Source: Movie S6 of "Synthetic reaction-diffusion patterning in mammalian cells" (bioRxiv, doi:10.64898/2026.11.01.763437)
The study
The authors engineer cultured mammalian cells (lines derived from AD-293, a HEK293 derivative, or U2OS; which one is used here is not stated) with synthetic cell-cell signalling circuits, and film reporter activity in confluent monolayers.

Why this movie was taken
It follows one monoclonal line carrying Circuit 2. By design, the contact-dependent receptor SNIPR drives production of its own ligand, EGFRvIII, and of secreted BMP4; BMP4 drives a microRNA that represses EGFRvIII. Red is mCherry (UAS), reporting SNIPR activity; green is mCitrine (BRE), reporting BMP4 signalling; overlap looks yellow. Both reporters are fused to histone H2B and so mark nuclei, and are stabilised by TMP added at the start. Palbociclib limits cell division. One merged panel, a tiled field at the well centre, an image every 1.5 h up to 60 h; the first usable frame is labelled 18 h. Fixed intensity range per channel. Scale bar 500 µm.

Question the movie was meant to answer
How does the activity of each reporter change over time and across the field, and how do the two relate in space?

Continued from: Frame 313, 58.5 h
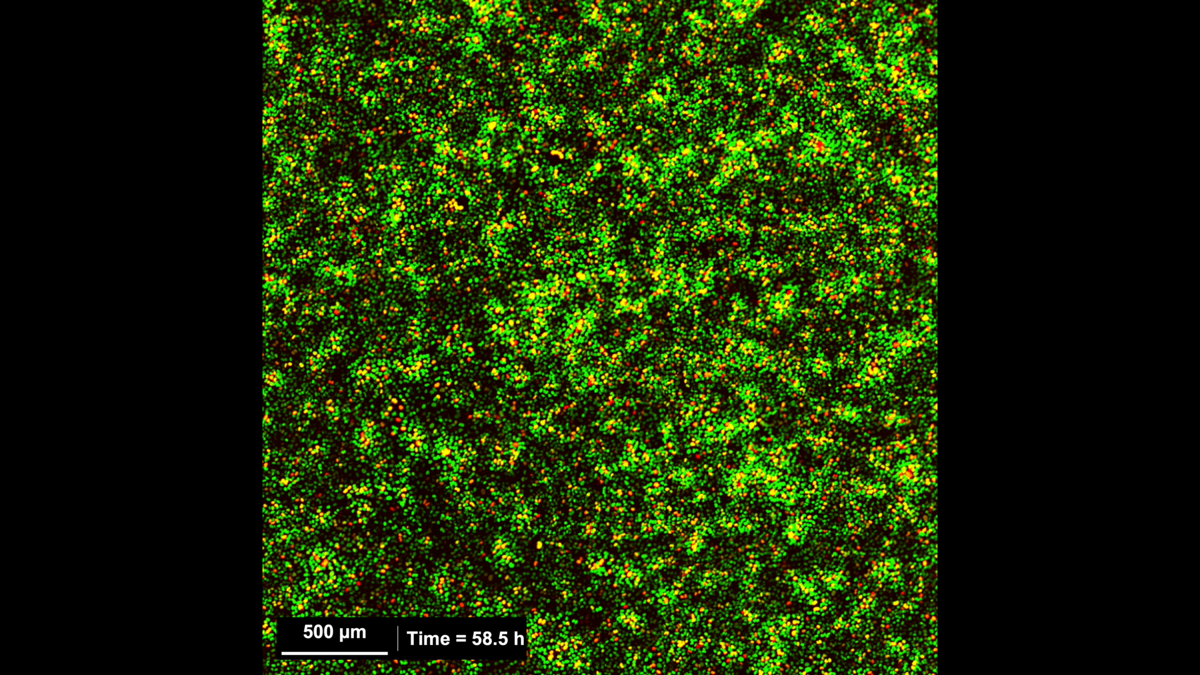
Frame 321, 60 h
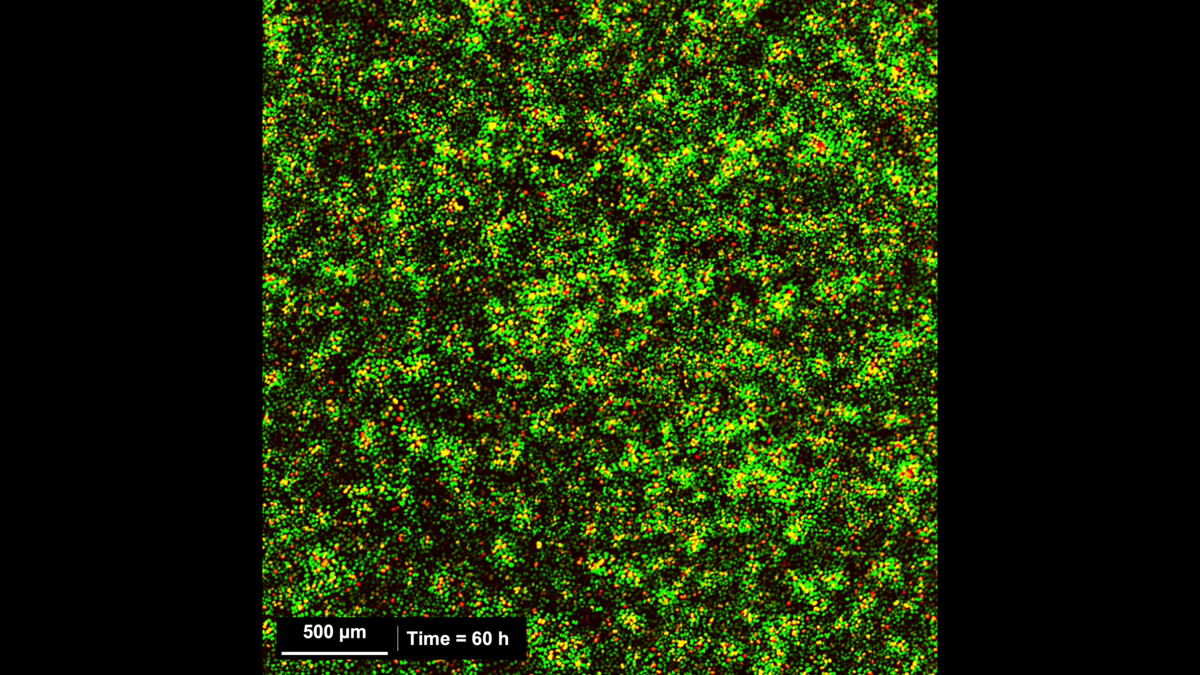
SNIPR activation is still climbing when the movie ends: about 5% more nuclei carry mCherry at 60 h than at 58.5 h, and mCitrine rises by about 2%. The circuit therefore ends without having reached a visible steady state.

Over the whole record, SNIPR activity grows from about 4% of nuclei at 18 h to about a third, doubling roughly every 12 h until the last part of the movie, by scattered activation and short-range clustering and never by a front. The BMP response, widespread at first, builds into fixed patches that contain many SNIPR-reporter-positive cells and extend beyond them. The two activities thus overlap in space, with the BMP response reaching farther, as short-range activation paired with a secreted inhibitor would predict.

Whether inhibition sets the pace and limit remains open, since weak EGFRvIII expression could slow the relay equally well. Comparing this line with one lacking the microRNA, or blocking BMP receptors, would help separate these. Continued increases show that some cells were still activating late, but stabilised H2B reporters in barely dividing cells would hide shutdown in those that activated earlier.

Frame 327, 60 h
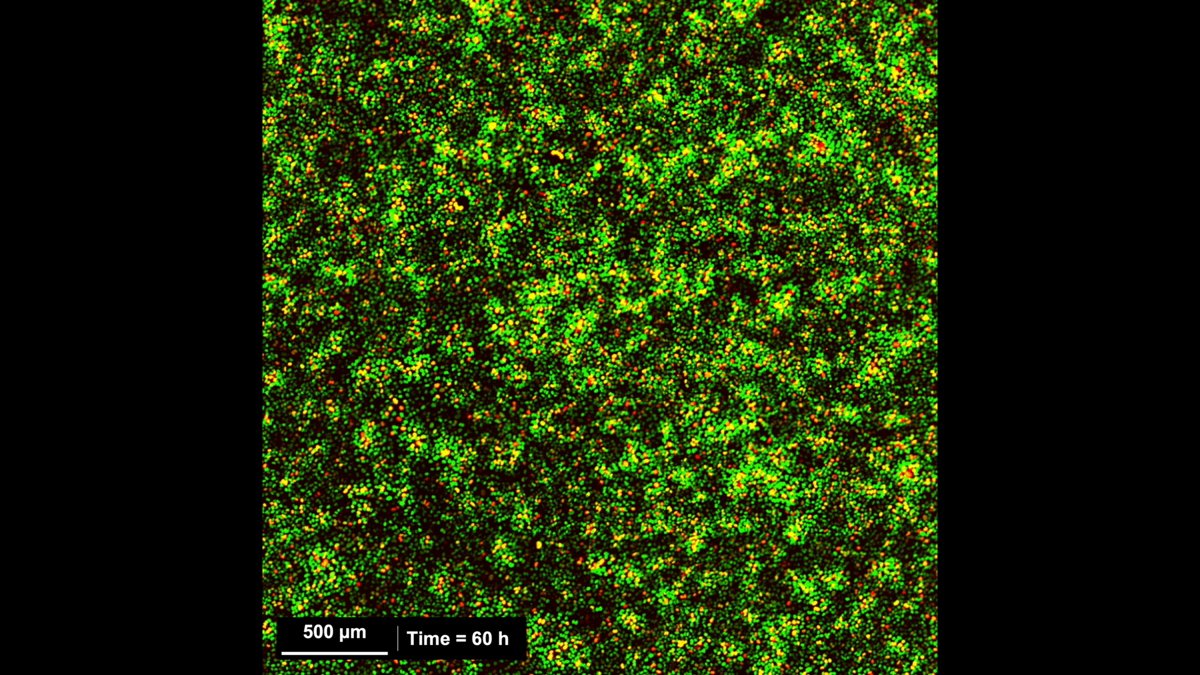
No biological time passes here: both images carry the 60 h clock and show the same nuclei with the same reporter levels, so their match is not evidence that SNIPR or BMP signalling has settled.

The final tissue calls for a caution about what the spatial overlap proves. BMP-responding cells extend beyond the mCherry-positive cells in many patches, including the broad central one, but a secreted ligand should outreach a contact-bound one whether or not its microRNA represses EGFRvIII. That reach therefore supports BMP4 acting on neighbours, not inhibition itself. Many mCherry-positive nuclei also lie inside strongly mCitrine-positive patches, and through the middle and later record the nuclei brightest in mCitrine switched on mCherry at least as often as the dimmest. Any repression has therefore not kept SNIPR activation out of BMP-responding cells. Probably it acts too late or too weakly to prevent activation, or lies behind the greater exposure to senders inside patches; slow, stabilised reporters could also blur the order of events.

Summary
In this engineered monolayer, contact through EGFRvIII activates SNIPR, which should drive more EGFRvIII and secreted BMP4; BMP4 should in turn silence EGFRvIII through a microRNA. mCitrine rises in nearly every nucleus within 4.5 h, before more than a stray cell shows mCherry, so the early BMP response is a shared baseline not made by SNIPR-active cells. mCherry then appears in scattered cells from about 6 to 7.5 h and marks about 4% of nuclei at 18 h, 7 to 8% at 30 h, 15% at 42 h and about a third at 60 h. Every new time point adds 5 to 11% more positive nuclei, and established ones rarely lose the reporter.

There is no travelling front. Early on, nuclei in apparent contact with a lone positive cell switch on two to several times as often as nuclei far from one, and new positives cluster near old ones more than chance predicts throughout. Short-range relay therefore probably contributes, but many cells, and most of the early ones, switch on away from contacts. The BMP response gains local halos from about 22 to 24 h, builds into fixed patches from about 36 h and keeps deepening to 60 h. The stabilised reporters record history, and the microRNA and EGFRvIII are unseen.

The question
The movie answers the question partly. The changes over time and space are clear: SNIPR reporter activity climbs steadily from sparse single cells (18 h) to many cells and small clusters (46.5–60 h) and is still rising at the end, while the BMP reporter goes from nearly uniform (18 h) to fixed, deepening patches (46.5, 52.5 and 60 h). The two increasingly overlap: about nine in ten mCherry-positive nuclei also carry mCitrine late in the movie, and the BMP response extends beyond them, over roughly 50 µm around one lone source cell and 75 to 100 µm around the upper-right group at 46.5 h. Some mCherry-positive cells lie outside strong patches, many of them recently activated. The patches have no clear regular spacing.

The movie does not show that BMP feedback limits activation. Nuclei with strong mCitrine switch on mCherry at least as often as dim ones, there is no line here without the microRNA, and the reporters hide shutdowns. In a companion movie of another Circuit 2 line, mCitrine is bright everywhere without DMH1, a BMP receptor inhibitor [PMC4489870], and with intermediate DMH1 it becomes separate spots. That suggests the baseline needs BMP receptor signalling, but the line differs and the dose used here is not stated.

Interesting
BMP halos lag SNIPR activation by about 12 h or more. The upper-right group has strong mCherry by 9 h and a clear halo at about 24 h; the lower-left group is conspicuous by 24 to 30 h and has a halo by 36 to 42 h. Secretion, response and slow reporter accumulation may add up to this delay. I am fairly sure of the delay for these two groups. Live tagged BMP4, or a fast BMP reporter, would test it.

Between patches, mCitrine rises until about 30 h and then drifts back, so that the dimmest quarter of the tissue ends near its 18 h level while patches nearly double. Shared BMP ligand may be running out there, with reporter lost by turnover or residual division; bleaching is possible. I am moderately sure of the decline, not its cause. pSMAD1/5 staining at 30 and 60 h would test this.

Cells that were mCherry-positive at 18 h gain mCitrine strongly, by about three quarters at 60 h, while mCherry-negative nuclei gain only about a quarter. They may respond to their own BMP4, or to that of nearby sources. I am fairly sure of the difference, although only about half of the cells could be followed to the end. Mixing in BMP-receptor-deficient senders would separate the two.

